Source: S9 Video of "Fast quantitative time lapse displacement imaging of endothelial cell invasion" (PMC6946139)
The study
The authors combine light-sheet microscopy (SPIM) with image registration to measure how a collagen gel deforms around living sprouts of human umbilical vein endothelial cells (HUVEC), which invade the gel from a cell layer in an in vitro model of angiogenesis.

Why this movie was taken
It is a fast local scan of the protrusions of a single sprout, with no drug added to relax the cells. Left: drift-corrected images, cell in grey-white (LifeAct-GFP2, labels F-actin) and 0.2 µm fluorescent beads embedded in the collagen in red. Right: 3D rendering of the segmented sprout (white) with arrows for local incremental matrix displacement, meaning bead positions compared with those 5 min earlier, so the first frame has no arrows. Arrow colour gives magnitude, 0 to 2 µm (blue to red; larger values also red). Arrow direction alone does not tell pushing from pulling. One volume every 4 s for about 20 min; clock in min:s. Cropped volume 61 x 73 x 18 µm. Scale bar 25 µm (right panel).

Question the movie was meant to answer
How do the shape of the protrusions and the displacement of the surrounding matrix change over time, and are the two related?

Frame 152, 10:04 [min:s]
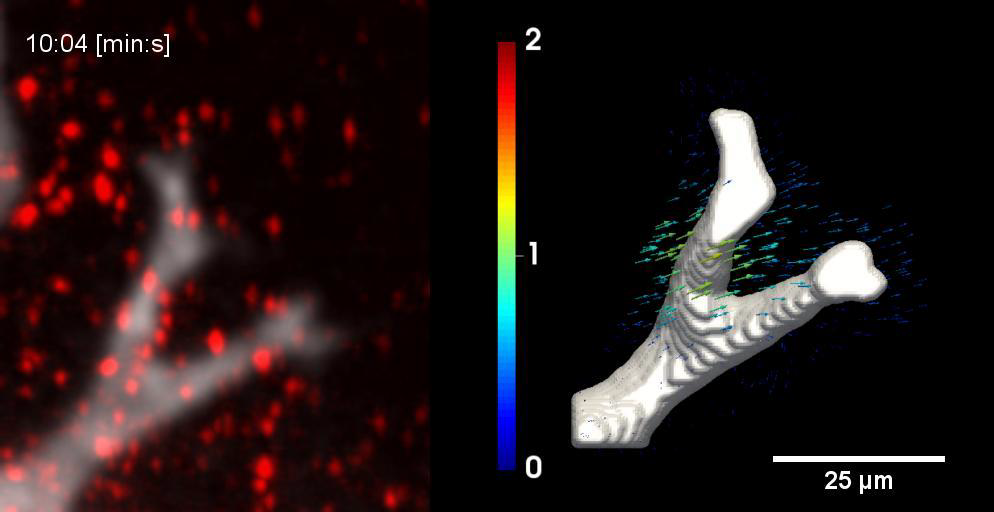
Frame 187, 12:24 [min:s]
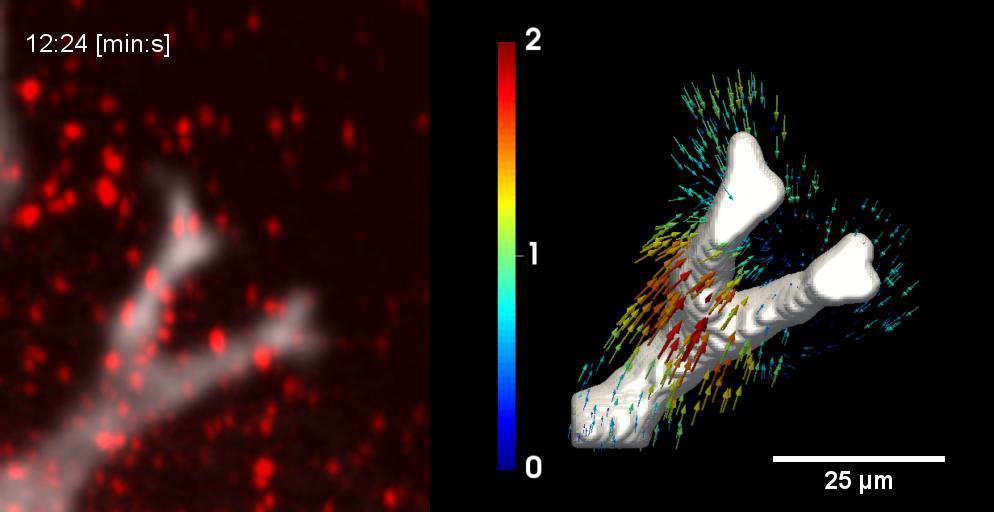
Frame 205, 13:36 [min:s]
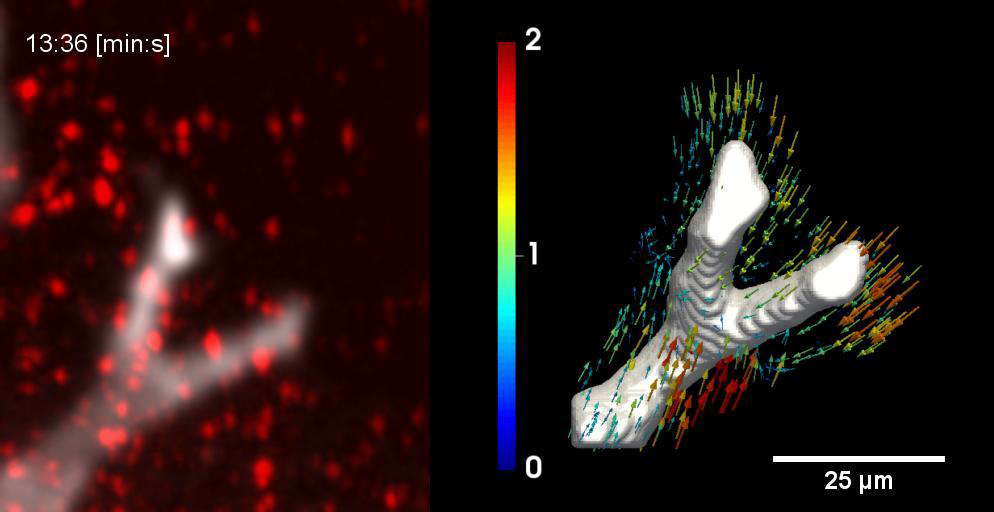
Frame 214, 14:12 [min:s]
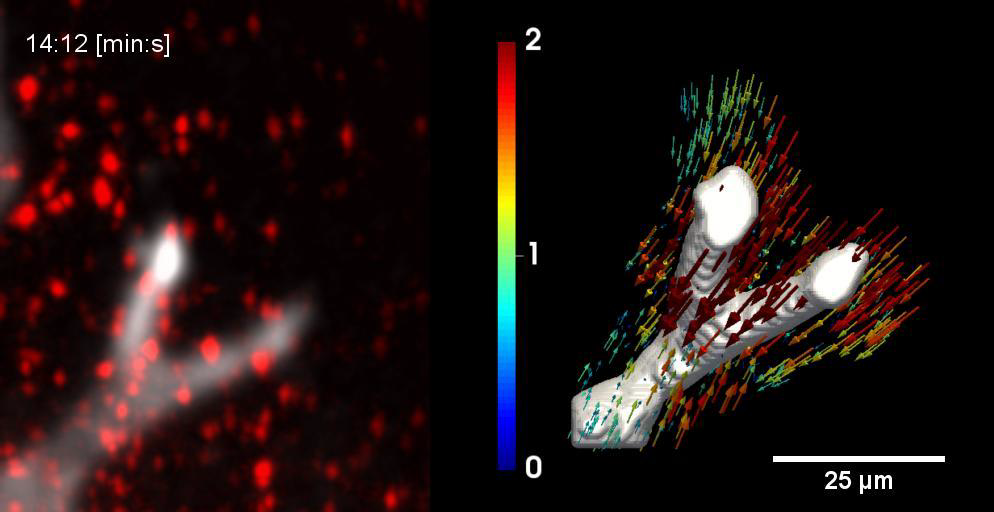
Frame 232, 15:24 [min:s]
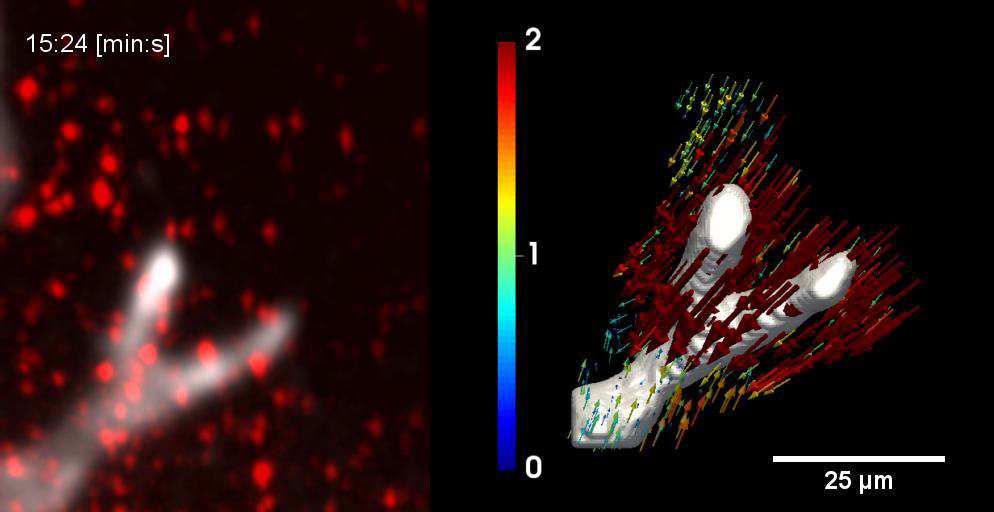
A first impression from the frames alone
Load-and-fail sequence: gel by the stalk and shaft is drawn forward, the motion at the shaft reverses within about a minute, and the longer tip collapses. Seen: from about 11:20 to 13:00 the shaft and stalk gel shows forward displacement that reaches or exceeds 2 µm at 12:28, while gel ahead of the longer tip moves inward. By 13:36 displacement around the shaft is weak, and by 14:08 it is at least 2 µm in the opposite direction. The longer tip retracts fastest at 13:36-14:12, its dim distal strand separates, and gel ahead stops following it. Inference: the sprout may have been pulling its own stalk forward against a tip anchor, which is productive traction, until the anchor slipped and the load reversed. This resembles motor-clutch load-and-fail behaviour, here inside a 3D gel. The shaft reversal seems to start before the fastest tip withdrawal, so matrix motion could warn of collapse. Alternatives are relaxation that started in the shaft, or a stronger pull from cells behind the fork.

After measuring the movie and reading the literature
Gel reverses direction before a sprout tip detaches
In one retraction of one blood-vessel sprout, gel beside a branch stopped moving forward and turned back roughly 75 seconds before the branch's tip pulled free quickly, so the tip coming loose did not start the reversal, although what did start it is untested.

What cannot be tested comes first. This is one retraction in one sprout, without myosin or adhesion labels or a relaxed gel, tracked in-plane. Five other movies were opened and none can test the order. Cause is therefore inference.

A sprout grips collagen at its tips and along its stalk; whether a branch advances or collapses depends on which grip holds while it contracts. I followed individual beads at 4 s instead of the arrows.

The observation holds. From about 10:00 to 12:24 gel beside shaft and stalk moves forward while gel ahead of the longer tip moves inward: the branch draws both ends together. Then 9 of 9 shaft and crotch beads turn back before 13:40, most at 12:04-12:28. Six of six stalk beads turn at 13:04-13:44. The place where forward and backward motion meet lies near 39 um along the axis until 11:44 and near 17 um at 12:48, and is poorly defined after that.

The tip shortens from about 8:00, nearly stalls from 12:20 to 13:40, then withdraws at about 6 um/min, leaving a dim strand. Mean motion ahead turns outward at 13:40, but recoil is clear in only 3 of 9 beads and absent in 3. Loss of a tip attachment is likely, not shown.

The 2 um arrows are extremes; the median is about 1 um. The display also delays the reversal by about a minute. The shaft in fact reverses about 75 s before fast withdrawal, so slip at 13:40 did not start it. It may add to the fastest phase, as shaft speed peaks at 13:44.

I favour a rearward shift in the balance of contraction, but several measurements speak against it. The fastest backward motion stays at 24-40 um instead of travelling, so pull may simply have grown in place. Stalk gel stops moving forward after 13:20. F-actin brightens distally. Overshoot past the 10:00 positions is only 1.0-1.7 um by 14:44, and rest position is unknown. An earlier partial slip remains possible.

The source paper reports contractile retraction and plots length, velocity and unsigned displacement; the signed reversal and its timing were not found. S9 Fig was not available. Pull, release and shuffling stalk beads are known in sprouts, and recoil after adhesion failure in single cells. What is left is the order, in one event: a new case of a known kind. The deciding test is fast imaging of more sprouts with myosin and paxillin labels.

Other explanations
(a) First reader's load-and-fail, slip causing the reversal. For: forward stalk motion, near-stalled tip, then snap and partial recoil; peak shaft speed coincides with release. Against: 9 of 9 shaft/crotch beads reverse earlier, while gel ahead still moves in. An earlier partial slip (11:00-12:20 retraction, side strands) is not excluded. As trigger 0.25.
(b) Stronger pull from cells behind the fork, or growing in place at the fork. For: both branches and crotch move back together, stationary hot spot. Against: stalk gel stays forward to about 15 min. 0.35; not separable from the best explanation with these data.
(c) Relaxation starting in the shaft, or loss of forward load. For: first motion is back towards 10:00 positions. Against: shaft and crotch pass those by 1.0-1.7 um at 14:44 and 2.2-2.9 um at 17:48, and gel ahead still moves in at first. The true rest position is unknown, so overshoot counts only against recoil to the 10:00 state. 0.2.
(d) 5-min reference or drift. Single-bead tracks keep the reversal; explains only displayed timing and size. <0.05.

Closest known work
PMC4763258 (opened, selected passages) is nearest: endothelial sprouts in collagen with beads; tip pull and release (beads return when bonds break during retraction), and stalk beads shuffling backward and forward. Left as new: the order at 4 s, shaft reversal before fast tip withdrawal, in one event. PMC6414652 (opened, selected passages): matrix stretch, adhesion failure, recoil; trailing edge of single cells and forward movement, here a leading tip that retracts. PMC6946139 (source, opened): contractile retraction, no signed order. PMC11378911 and PMC8044977: abstracts only. Searches in checks gave nothing closer.

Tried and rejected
Drift, duplicated frames, global shift: rejected. 5-min reference as sole cause: rejected, though it delays the visible reversal by about a minute. S8 as replicate: same sprout. S2, S4, S6: cannot test order. Tip slip at 13:40 as starter of the reversal: rejected on order; as contributor to the fast phase: not rejected. Shaft reversal as warning of the first shortening: rejected, the tip retracts from about 8:00. A contraction zone that visibly travels: not supported, the fastest backward zone is stationary. Local versus fixed axis and 6 versus 9 um cut-off: same meeting point before 13:20.

